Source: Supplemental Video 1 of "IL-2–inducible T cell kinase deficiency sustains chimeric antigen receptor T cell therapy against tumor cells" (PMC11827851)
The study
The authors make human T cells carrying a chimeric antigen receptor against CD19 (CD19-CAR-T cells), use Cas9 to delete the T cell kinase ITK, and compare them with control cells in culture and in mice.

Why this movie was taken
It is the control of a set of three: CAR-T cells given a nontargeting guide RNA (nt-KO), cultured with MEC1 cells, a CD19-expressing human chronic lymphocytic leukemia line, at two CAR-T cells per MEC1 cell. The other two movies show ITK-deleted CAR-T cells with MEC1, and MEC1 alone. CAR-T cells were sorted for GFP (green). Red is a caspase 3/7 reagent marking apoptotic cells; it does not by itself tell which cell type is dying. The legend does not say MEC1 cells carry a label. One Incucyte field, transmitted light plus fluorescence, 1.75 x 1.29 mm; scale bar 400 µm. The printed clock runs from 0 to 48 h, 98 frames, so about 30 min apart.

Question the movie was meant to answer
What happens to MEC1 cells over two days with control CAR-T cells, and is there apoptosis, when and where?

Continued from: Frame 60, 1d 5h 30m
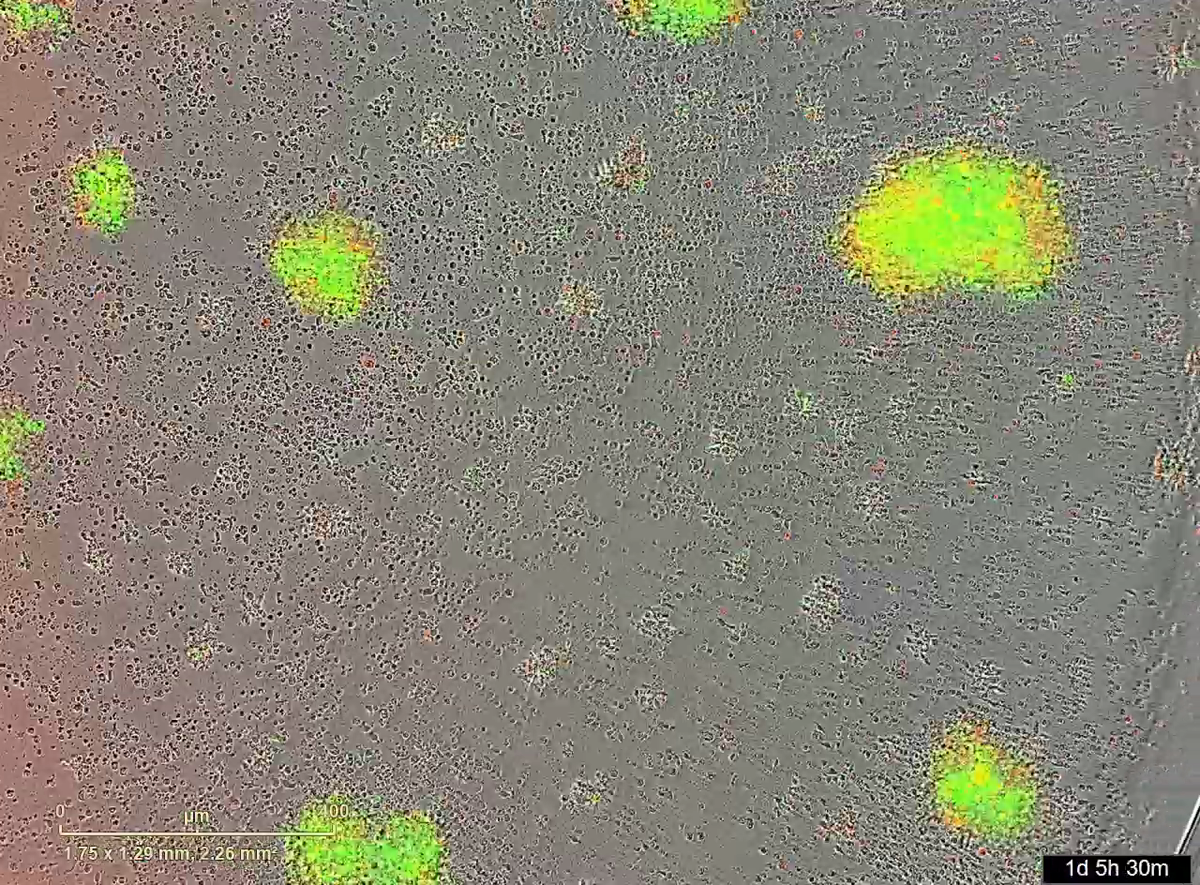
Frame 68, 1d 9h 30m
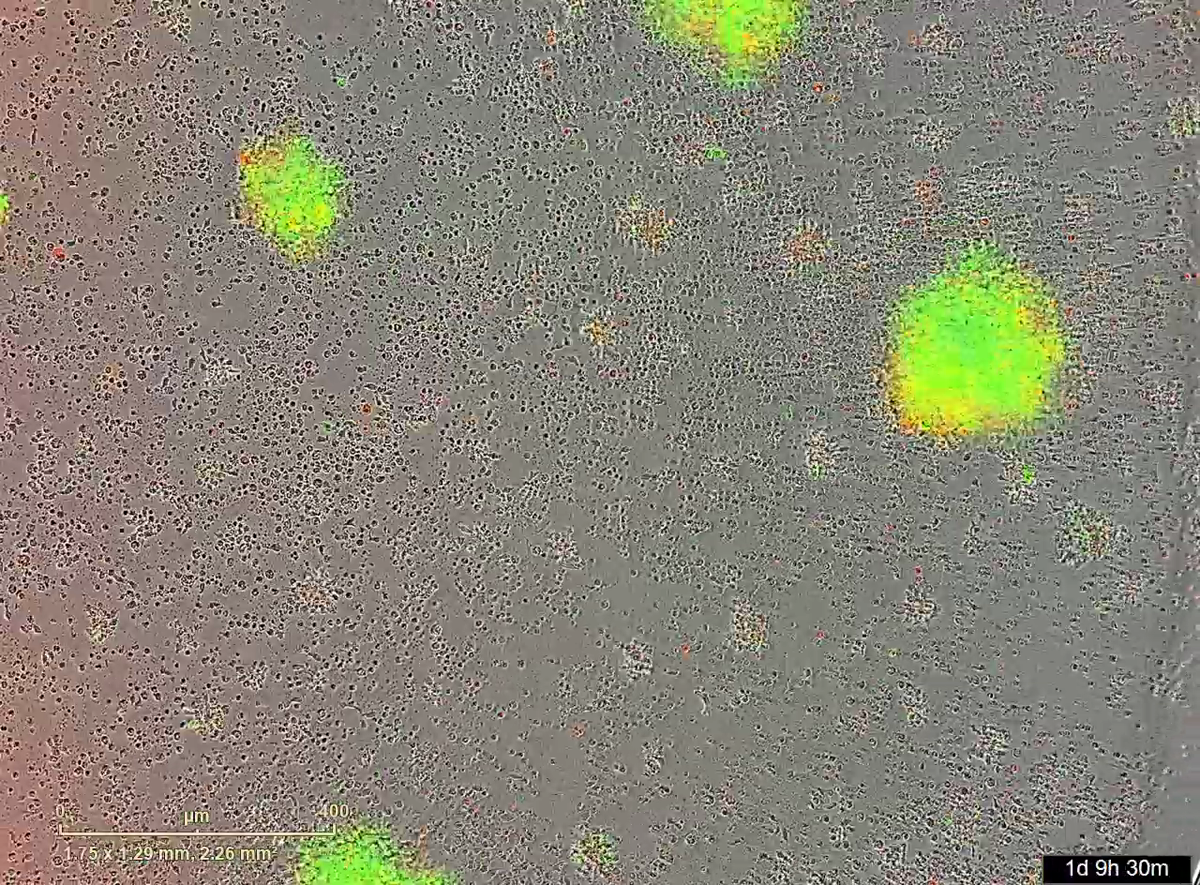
The largest CAR-T/MEC1 mass finally rounds up, with CAR-T cells still tightly bound to one another. Its notch disappears and returns between 30 and 30.5 h, is gone by 31 h, and the mass shortens clearly by 32 h; by 33 h it is a compact body, now roughly 270 by 295 µm. Its projected area changes little, which suggests rearrangement of adhering cells more than cell loss; tilting may contribute. A GFP-rich knob still projects from its upper side, perhaps a remnant lobe or a recently attached group.

Smaller clusters also fuse: the two-lobed one at the lower edge has a single outline by 31 h, and the small GFP-rich cluster joins a neighbour by 31.5 h. That pair and the lower-right cluster then leave the field, so their absence does not mean death.

Caspase 3/7 signal begins to wane in the largest mass: the outer layer is dimmer than at 30 h while its GFP is unchanged, so brighter GFP is not hiding it. The remaining signal is strongest on the lower-left rim and sparse on the knob. Caspase signal also persists in small groups, some containing GFP-positive cells, consistent with local killing. Dispersed cells remain abundant and small; MEC1 clearance is not directly shown.

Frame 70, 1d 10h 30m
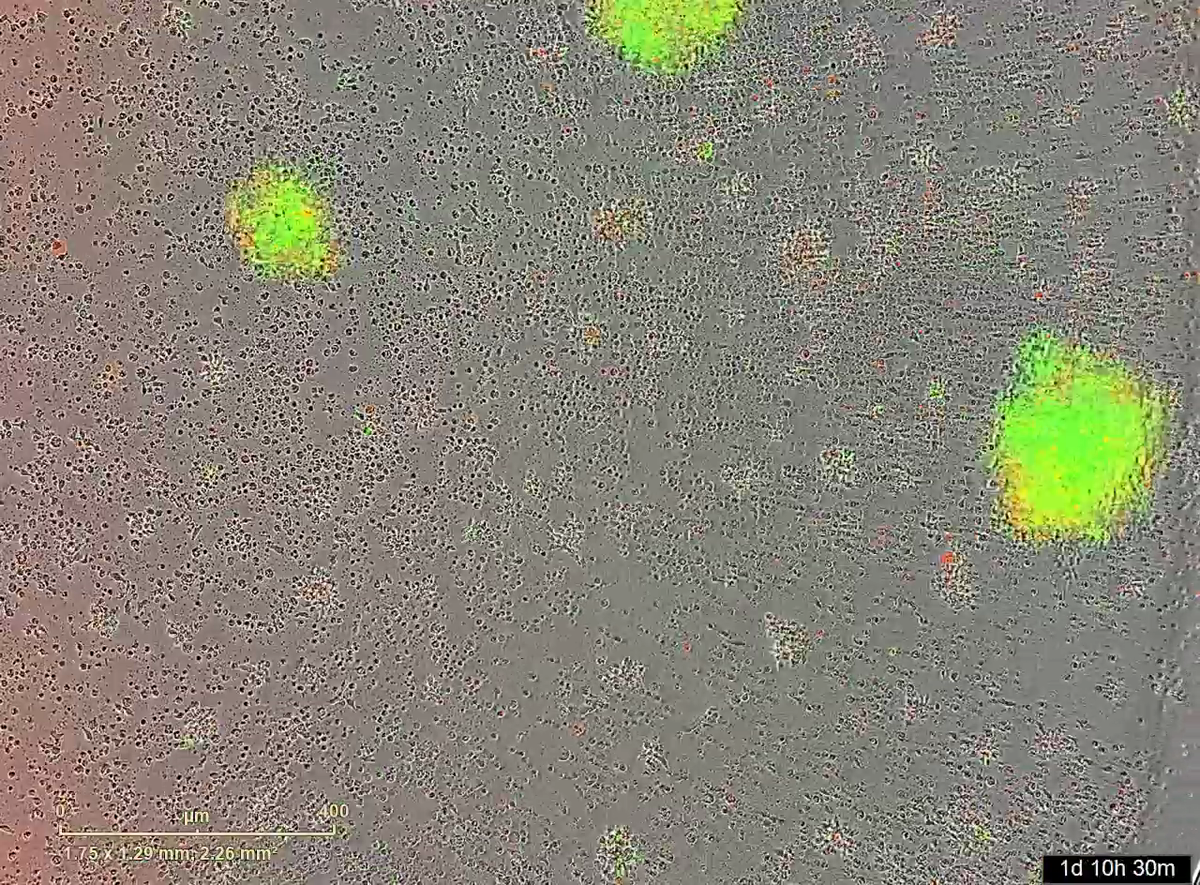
The largest CAR-T/MEC1 mass is moving through the layer of dispersed cells and appears to take in small groups on its way. It travels about 200 µm toward the lower right at a steady 3–4 µm/min while cells far from it hold position, so this is not field displacement. Other large clusters shift in different directions, and the lower one leaves view. Collective T cell crawling could manage this pace, but local flow acting on tall, loosely attached clusters is also possible.

Two small GFP-containing groups just ahead touch the mass by 34 h and are not separate at 34.5 h, so they were probably incorporated, though the mass could be hiding them.

A compact caspase 3/7-positive clump appears just beyond the mass's caspase-rich lower rim at 34 h and lies against a small group by 34.5 h. It may be shed dying cells, supporting traffic of apoptotic cells both into and out of clusters. Dispersed cells remain abundant; MEC1 clearance is still undemonstrated.

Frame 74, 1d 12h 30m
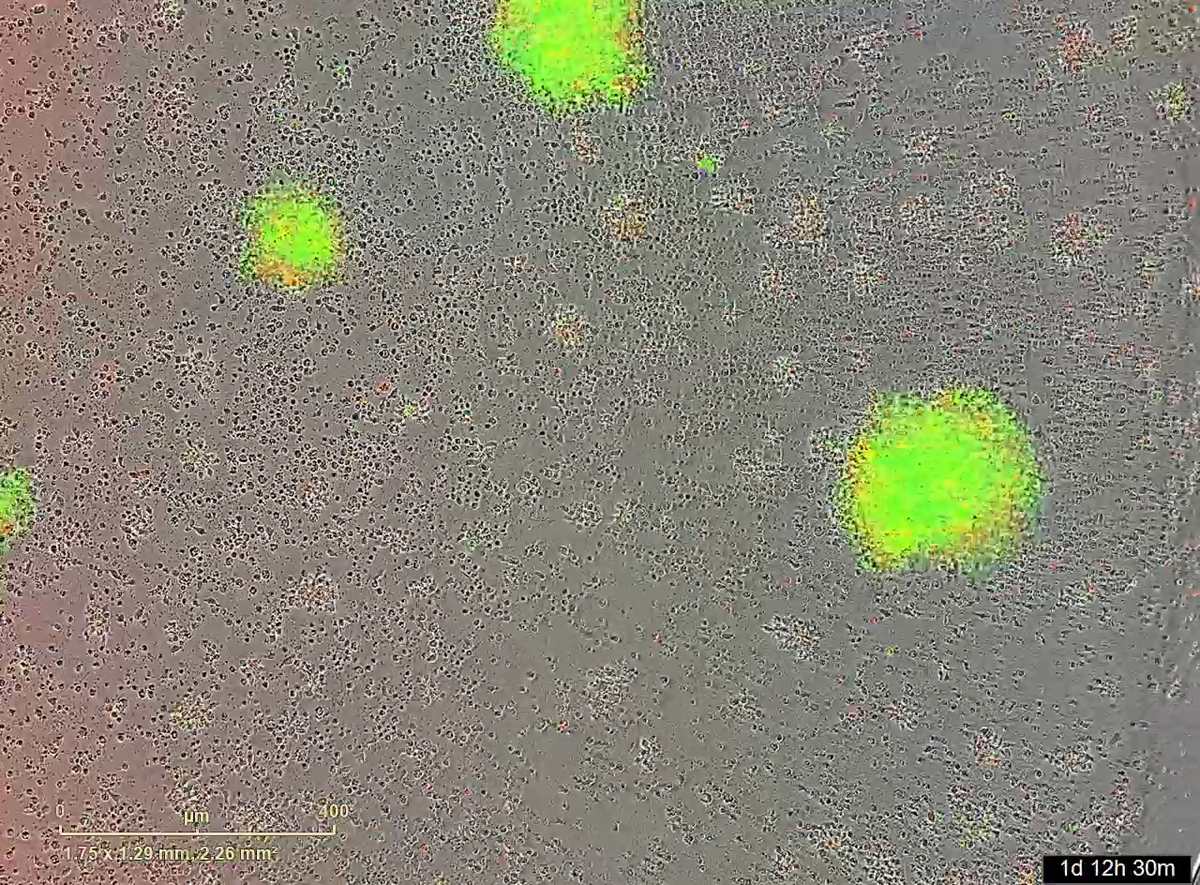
The largest CAR-T/MEC1 mass reverses course and sweeps over nearby groups, including the dying cells I suggested it had shed. It stays near the right side until 36 h, then moves about 175 µm back toward the centre within 30 min (about 6 µm/min) relative to the dispersed layer. The caspase 3/7-positive clump first blends into its neighbouring group; by 36.5 h that group and a small GFP-positive one lie where the mass now sits, probably incorporated but possibly hidden. The abrupt reversal weakens my suggestion of collective T cell crawling and favours intermittent flow on a loosely anchored aggregate; clusters in MEC1 cultured alone also travel, fuse and change shape at this age, so T cells are not needed for such movement. The upper cluster moves leftward more steadily, while the left one barely moves.

The mass remains deformable: three-cornered at 35 h, lobed at 35.5 h, oval with its knob absorbed by 36 h, then shallowly notched again, so rounding is reversible.

Caspase signal in the mass is now lower than at 30 h at all depths, while GFP there is as bright as before, so fewer cells in it are probably newly dying. Small, GFP-poor groups keep theirs, two toward the upper right now prominent. Dispersed cells remain abundant but small.

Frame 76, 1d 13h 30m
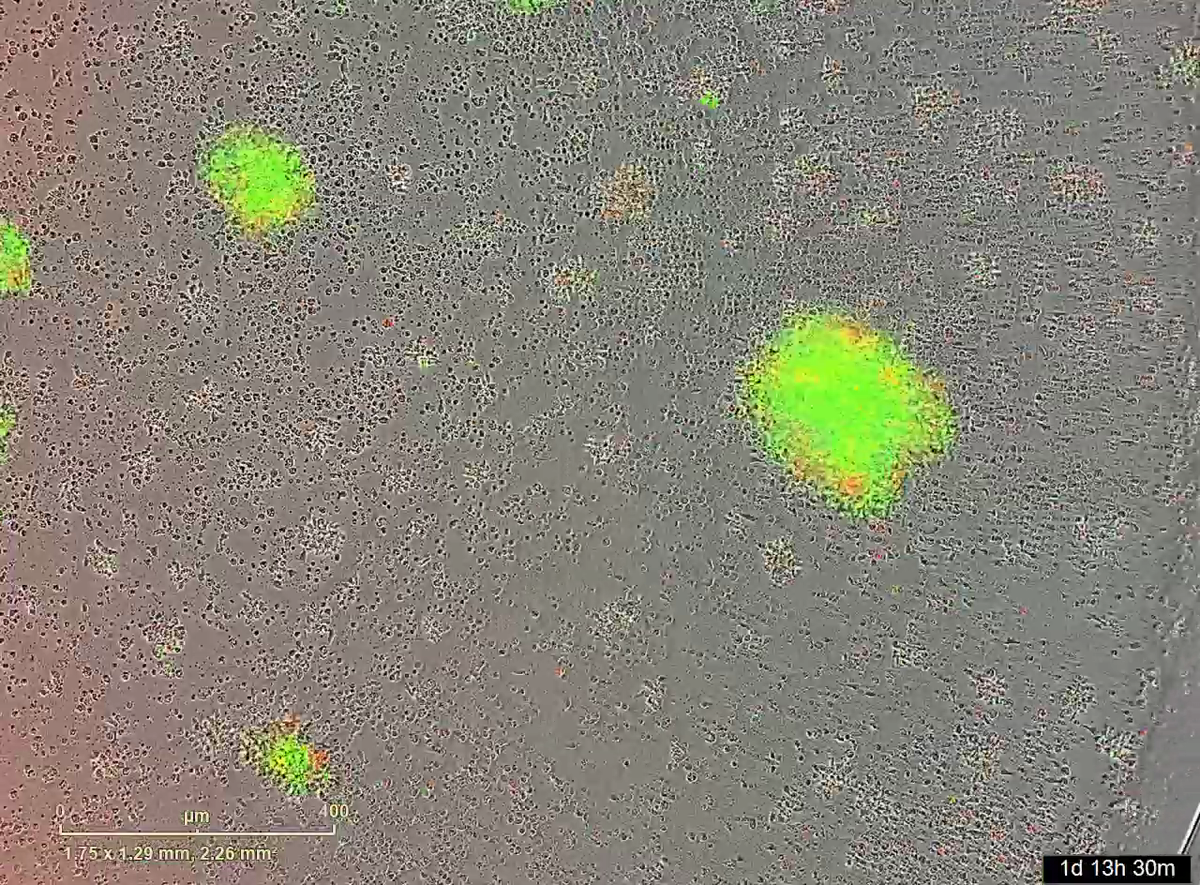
The largest CAR-T/MEC1 mass keeps travelling back toward the centre, but slows. Relative to the dispersed cells it covers roughly 90 µm by 37 h and 50 µm by 37.5 h, after about 175 µm in the preceding half hour; the abrupt upward jump by 37.5 h is field displacement. The upper and left clusters also move leftward, the upper one faster and then nearly out of view. This shared bias fits a fading flow acting on loosely anchored aggregates better than T cell crawling, although one cluster entering at the left edge does not follow it. Small groups ahead of the mass are no longer separate by 37.5 h, either incorporated or hidden. Its outline changes from rounded to obliquely oval with a deep notch, so its cells are still exchanging contacts.

A small cluster enters from below with caspase 3/7-positive foci beside its GFP-positive core, consistent with local killing or captured dying cells. Caspase signal otherwise stays patchy. Dispersed cells stay abundant but small, so they neither prove nor exclude MEC1 clearance.

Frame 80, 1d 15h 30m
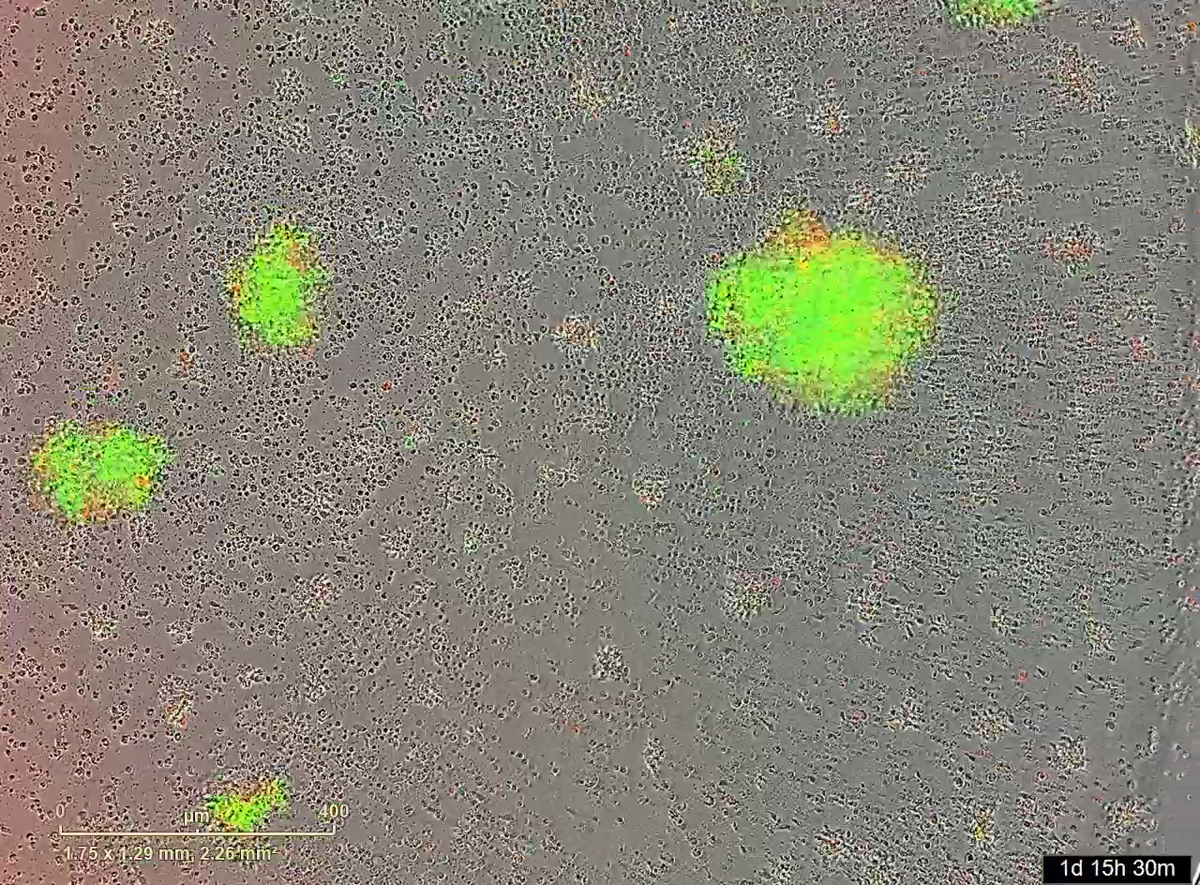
The CAR-T/MEC1 clusters gather apoptotic cells from outside, which supports the view that some rim caspase 3/7 signal is imported. A GFP-poor, caspase-positive group stays separate above the largest mass until 15 h (day 1). By 15.5 h it is no longer separate, and a caspase-rich knob projects from the mass's near side, so its cells were probably dying before capture. Another caspase-positive group joins a small GFP-bright one by 15 h; here too, death precedes the visible contact.

The mass barely moves relative to the dispersed layer from 14 to 14.5 h, then travels about 190 µm upward by 15 h and less than half that by 15.5 h. The left cluster drifts the opposite way, so my "fading flow" was too simple: uneven, intermittent flow is likelier, though crawling remains possible.

Two clusters at the left edge join by 14 h, so adhesion remains strong, but they are still a two-lobed body about 200 µm long at 15.5 h. Caspase signal shows no surge, and the dispersed cells remain abundant but small.

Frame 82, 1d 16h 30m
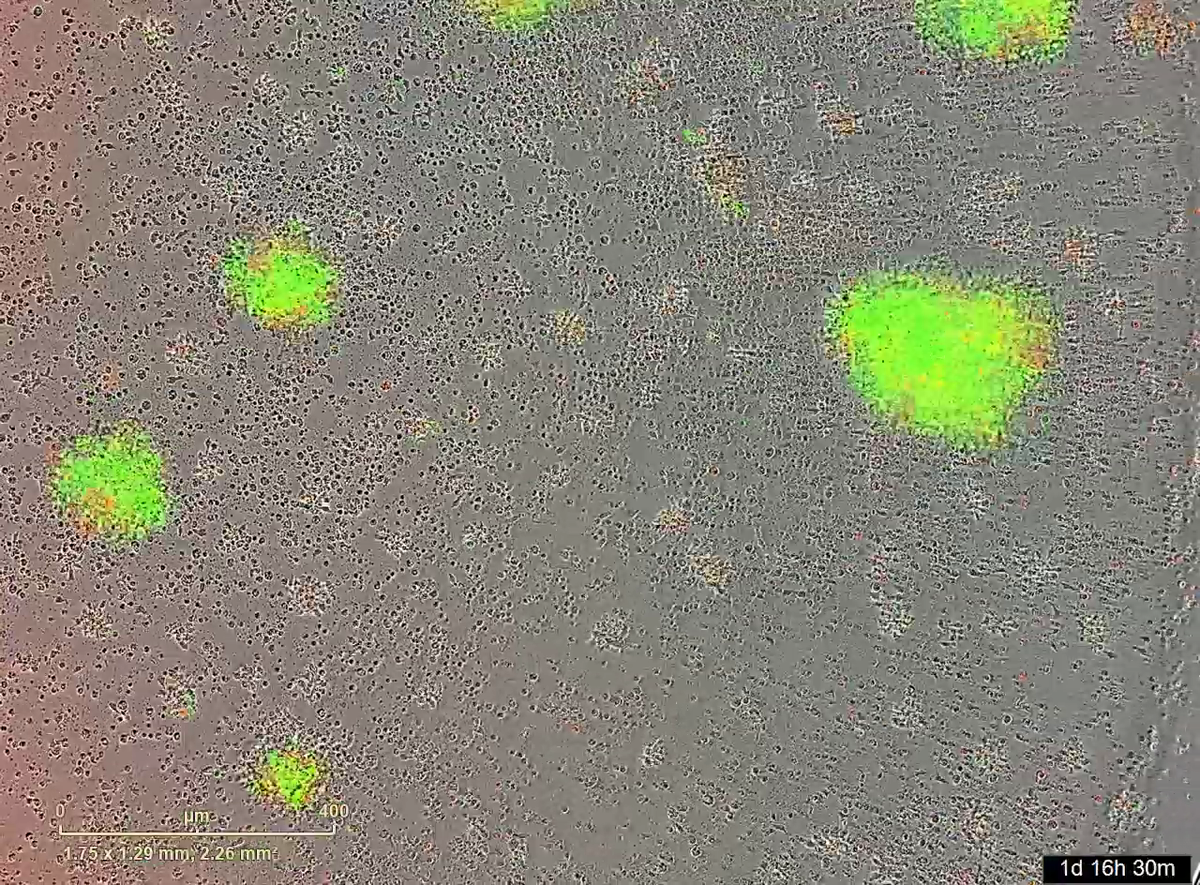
The largest CAR-T/MEC1 mass shows that contact with dying cells need not last. By 16 h (day 1) the caspase 3/7-rich knob spreads into a band along its upper rim. Over the next half hour the mass moves about 160 µm down and right. Its upper right edge is then caspase-rich, so most of that band was probably carried along, perhaps by rotation. A loose patch of cells with only faint caspase signal lies where the band had been, close to where the GFP-poor group had sat before contact. Either a few weakly adhering apoptotic cells dropped off, or the mass had partly ridden over that group and loosened it; both make capture look incomplete or reversible.

The pause and sudden reversal (over 5 µm/min), while most dispersed cells hold position, again favour intermittent local flow over crawling. The smaller clusters on the left become more compact, so adhesion among their cells persists. A GFP-poor, caspase-rich group becomes prominent at the upper right. Dispersed cells remain abundant but small, and MEC1 clearance is not directly shown.

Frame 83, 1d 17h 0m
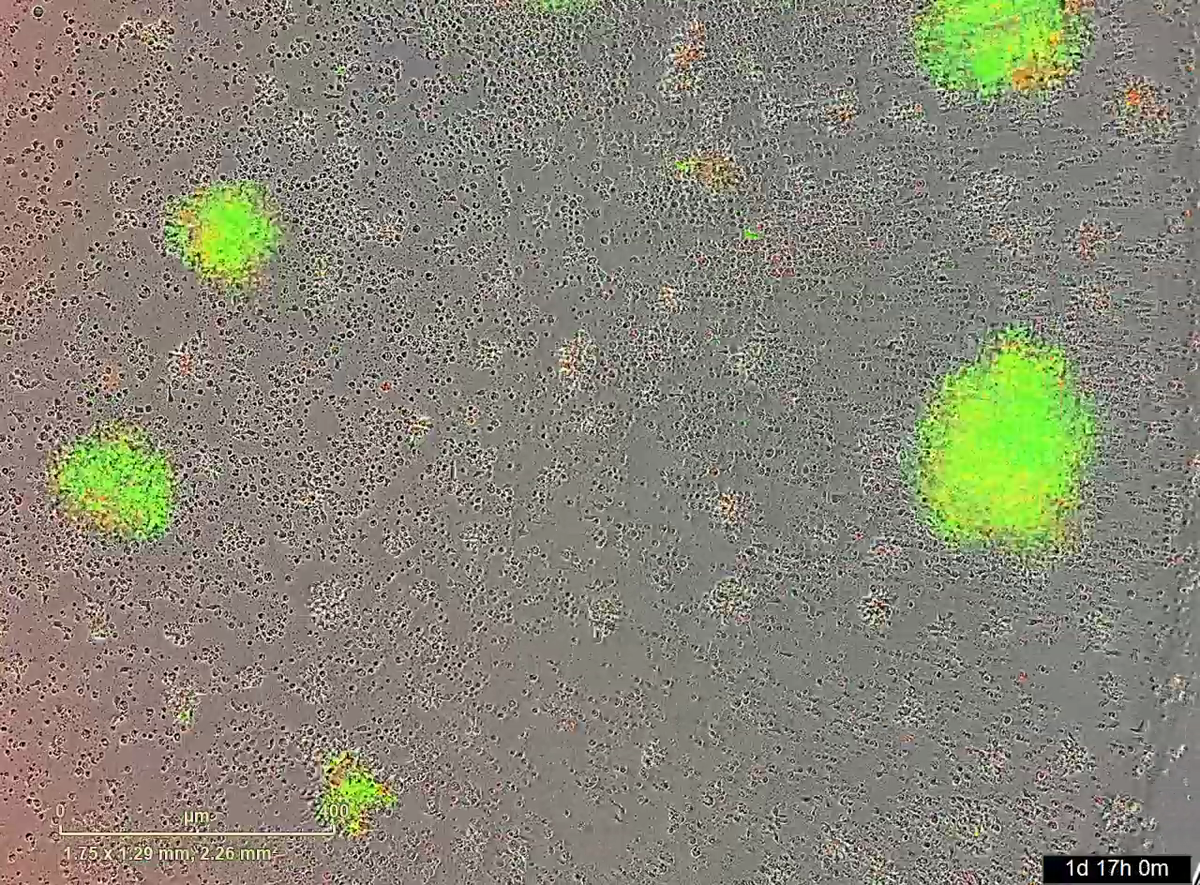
The largest CAR-T/MEC1 mass keeps sliding down and right, leaving the loose patch of cells behind. It moves about 165 µm in 30 min (over 5 µm/min) against a stationary dispersed layer. The patch stays in place and loosens, and its caspase 3/7 signal is very faint and no longer fading toward the mass, so the number of apoptotic cells dropped, if any, is small. Because a GFP-poor group lay at almost the same place before contact, the patch may be that group loosened by the passing mass rather than cells captured and released.

The mass changes from broad to pear-shaped, about 330 µm long, and its caspase-rich right edge is no longer evident; rotation toward the lower rim or out of view could explain this. Other clusters move independently: the upper-left one about 110 µm up and left, the bottom one about 100 µm right, its left neighbour hardly at all, again fitting uneven flow.

Within the small caspase-positive group higher up, cells become more compact, and a GFP-bright fragment now lies apart, so attachment there also seems reversible. Dispersed cells remain abundant but small.

